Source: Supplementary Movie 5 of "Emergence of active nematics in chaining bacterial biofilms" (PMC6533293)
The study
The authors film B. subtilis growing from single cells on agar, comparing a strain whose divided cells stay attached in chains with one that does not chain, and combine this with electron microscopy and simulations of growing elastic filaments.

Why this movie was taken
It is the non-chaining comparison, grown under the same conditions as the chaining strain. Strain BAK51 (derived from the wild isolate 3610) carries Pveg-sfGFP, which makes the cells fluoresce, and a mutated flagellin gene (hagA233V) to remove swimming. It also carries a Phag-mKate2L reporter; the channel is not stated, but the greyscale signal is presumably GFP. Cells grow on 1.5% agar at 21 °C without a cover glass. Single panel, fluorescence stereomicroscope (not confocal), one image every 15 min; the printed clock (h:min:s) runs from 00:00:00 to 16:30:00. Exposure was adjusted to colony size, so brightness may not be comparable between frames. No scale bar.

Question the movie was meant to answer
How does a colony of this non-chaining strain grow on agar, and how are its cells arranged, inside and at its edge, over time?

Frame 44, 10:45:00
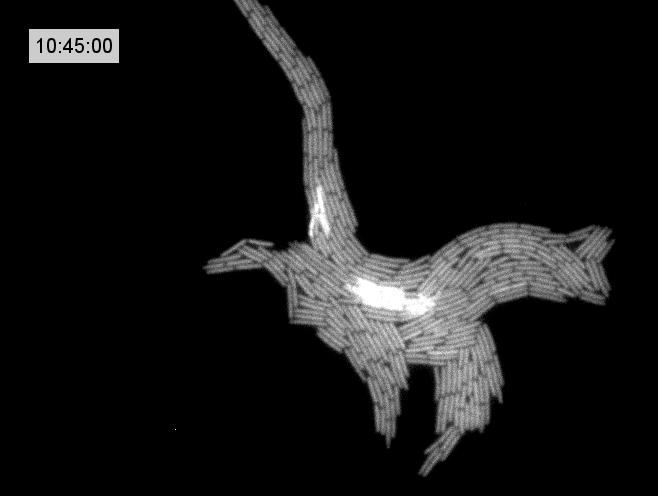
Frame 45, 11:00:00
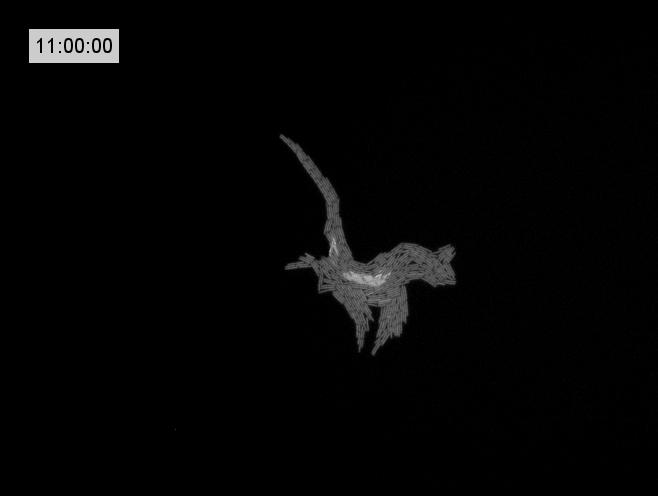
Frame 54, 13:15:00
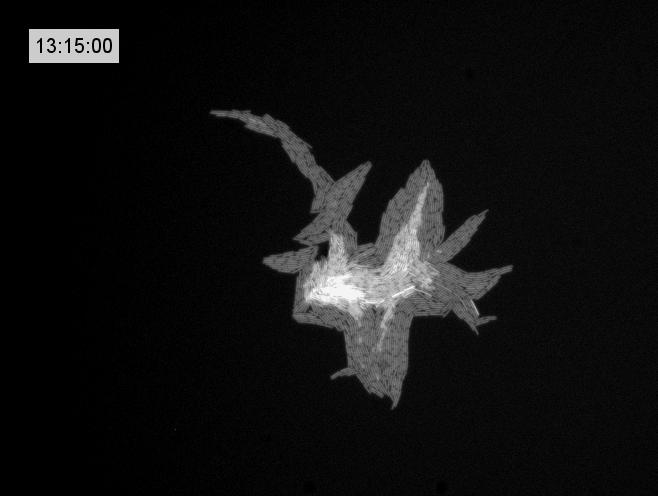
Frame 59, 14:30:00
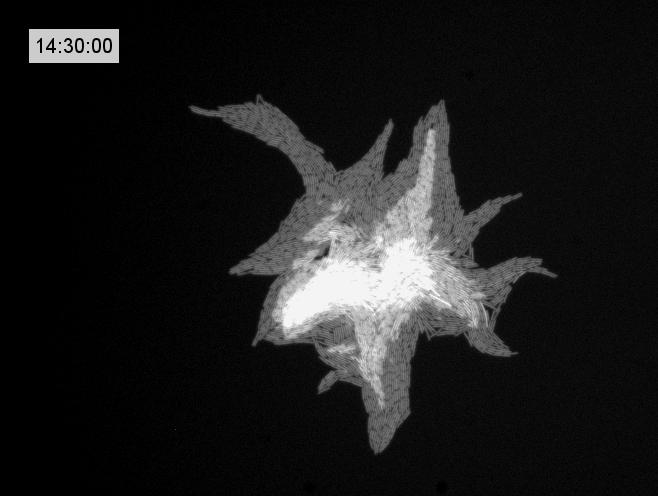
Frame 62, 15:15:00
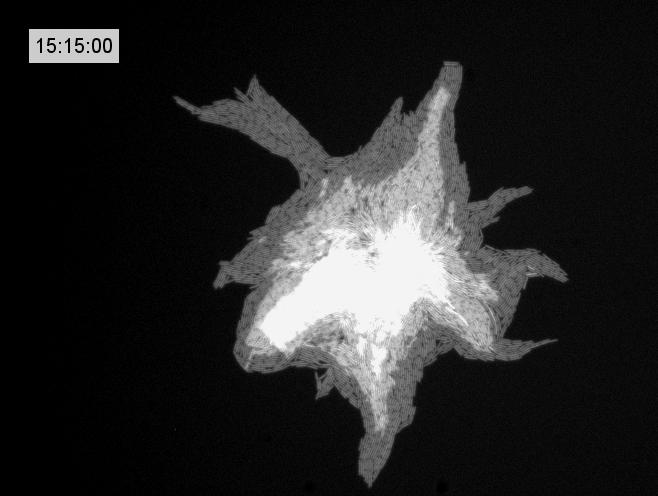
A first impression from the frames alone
Thin, very bright strings several cells long in a strain that should not chain. Narrow bright lines about one cell wide appear by 11:15 to 12:15 and run smoothly for roughly three to four cell lengths (my estimate from the close-ups). They look brighter than the second layer around them. They remain recognisable as curved arcs through 13:00 to 14:30, while the raised layer spreads around them. Raised cells elsewhere form broad patches of short rods. The strings could be residual chains from a minority of cells whose daughters failed to separate; SigD-dependent chaining is known to vary between cells in B. subtilis. They could also be unlinked cells trapped in file above a seam between two rafts, or a ridge where two rafts press together and overlap. The earlier notes do not explain them.

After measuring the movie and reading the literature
Bright strings are separate pieces, not one chain
In one bacterial colony that should not form chains, a few thin bright strings are real, but the main one is a file of separate long pieces rather than a single chain; three of four measured pieces lengthen more slowly than the colony as a whole, and why they are bright is not settled.

The first reader saw thin, very bright strings several cells long in a strain that should not chain. The strings are real. Ordinary monolayer lines reach a peak-to-side ratio of 1.31-1.34 at the 99th percentile; the main string's right piece (B) reaches 1.64 before anything covers it, and a line at the free right edge (E) holds about 1.75. They are rare: of 13 candidate tracks in the single layer, 2 persisted for three frames or more, E and B.

Three parts of the description change. The strings begin inside the single layer; B is traceable to one slightly bright cell of ordinary length at frames 42-44. They are no brighter than the raised sheet until it covers them, when B jumps from 167 to 218 and nears saturation. And the main arc is a file of pieces: the gap between A and B falls close to monolayer brightness at frames 49-51 and widens to about 7 px, which is the reader's own refuter for one chain.

The cause is not settled. I first read the pieces as slow-growing cells that dilute their GFP less. Three of four pieces (E, B, C; doubling 158, 172 and about 180 min) lengthen more slowly than the colony, whose area doubles in 88 min; the fourth, T, is bright but as fast as the colony, and dims. The proper control is the neighbouring tissue. A local-expansion measurement that recovers a synthetic case (0.118 for 0.117) gave only 0.026-0.035 per frame around B at frames 49-51, no faster than B itself; around E it gave 0.05-0.15 from one to four patches, against 0.066 for E. So slowness relative to neighbours is unsupported for B and only hinted at for E. E also brightens faster than dilution alone predicts. I keep the slow-growth reading at about 40%.

Overlap or lifting of cells remains open, since strands that seem to lie over others look alike in Movie 1. Within a piece, unseparated daughters or a filament cannot be told apart: E and C pass normal cell length without a resolved gap. Confocal sections, a membrane dye and the Phag channel would decide; none is available.

The source paper does not mention this in what I read; its images of this strain (Fig. 1g, Supplementary Figs. 2, 14, 15) show packed rods, a smooth colony and double layers. GFP dilution and growth variation in B. subtilis are already known (PMC5524720, PMC4366234). What remains is a modest observation in one colony.

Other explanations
1. Residual chains (SigD-OFF cells), about 0.2. For: E and C exceed normal length with no resolved gap and bend smoothly. Against: A and B part and B side-steps; chaining alone does not explain extra brightness. Within a piece, unseparated daughters and filaments cannot be told apart. Needs a membrane dye and the Phag channel; cannot be run.
2. Raised cell or file on the monolayer, or a seam/overlap ridge, about 0.25. For: strands that seem to lie over others look alike in Movie 1; E (about 150-167) approaches the two-layer mode 170-180; slow local area expansion around B is what a layer losing cells upward would show. Against: B ancestor is a bright cell in the single layer, E has no second raft beyond it and brightens gradually. Needs confocal sections; cannot be run.
3. Unrelated cells trapped in file, about 0.1. The file part is seen; kinship was not traced.
4. Artefact (saturation, exposure step, compression), about 0.05. Ratios are local and bright cells precede the f44-45 zoom/exposure change; saturation affects B only from about f52.

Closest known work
Nearest opened: PMC5524720. B. subtilis, titratable constitutive GFP: faster growth lowers mean GFP by dilution, partly compensated by synthesis. Same: the dilution principle in this species. Differs: population growth rates and flow cytometry.
PMC4366234 (opened): isogenic B. subtilis in live microcolonies differ in growth rate through RnaC/S1022 noise on AbrB. Same: growth-rate variation between kin. Differs: strain, AbrB-GFP, minimal medium, first 20 min.
Left as new: only the sight of a few long bright pieces in one 3610-derived colony on agar; no new mechanism is shown.
Abstracts only: PMC5118428 (K-state growth arrest), PMC12403567 (ComK overexpression, elongated cells), PMC6282208 (biofilm/motility bistability), PMC9486643 (3610 colony time-lapse).

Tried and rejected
Rejected: one continuous chain for A-B (widening gap); 'brighter than the second layer' for f46-51. Not accepted: dilution alone as the quantitative account (E brightens too fast); whole-colony rate as a sufficient control, after the local test gave slow expansion around B. The local test itself degrades late: all-monolayer medians 0.103, 0.048, 0.107, 0.056, 0.004 at f47, 49, 51, 53, 55 with wide spread, although it is exact on a synthetic case. Failed: ridge survey in chaining Movie 1 (missed visible strands or called whole chains bright); cell segmentation (a check failed; a check kept only 8-23 cells per frame); threshold length of B once the sheet covered it.

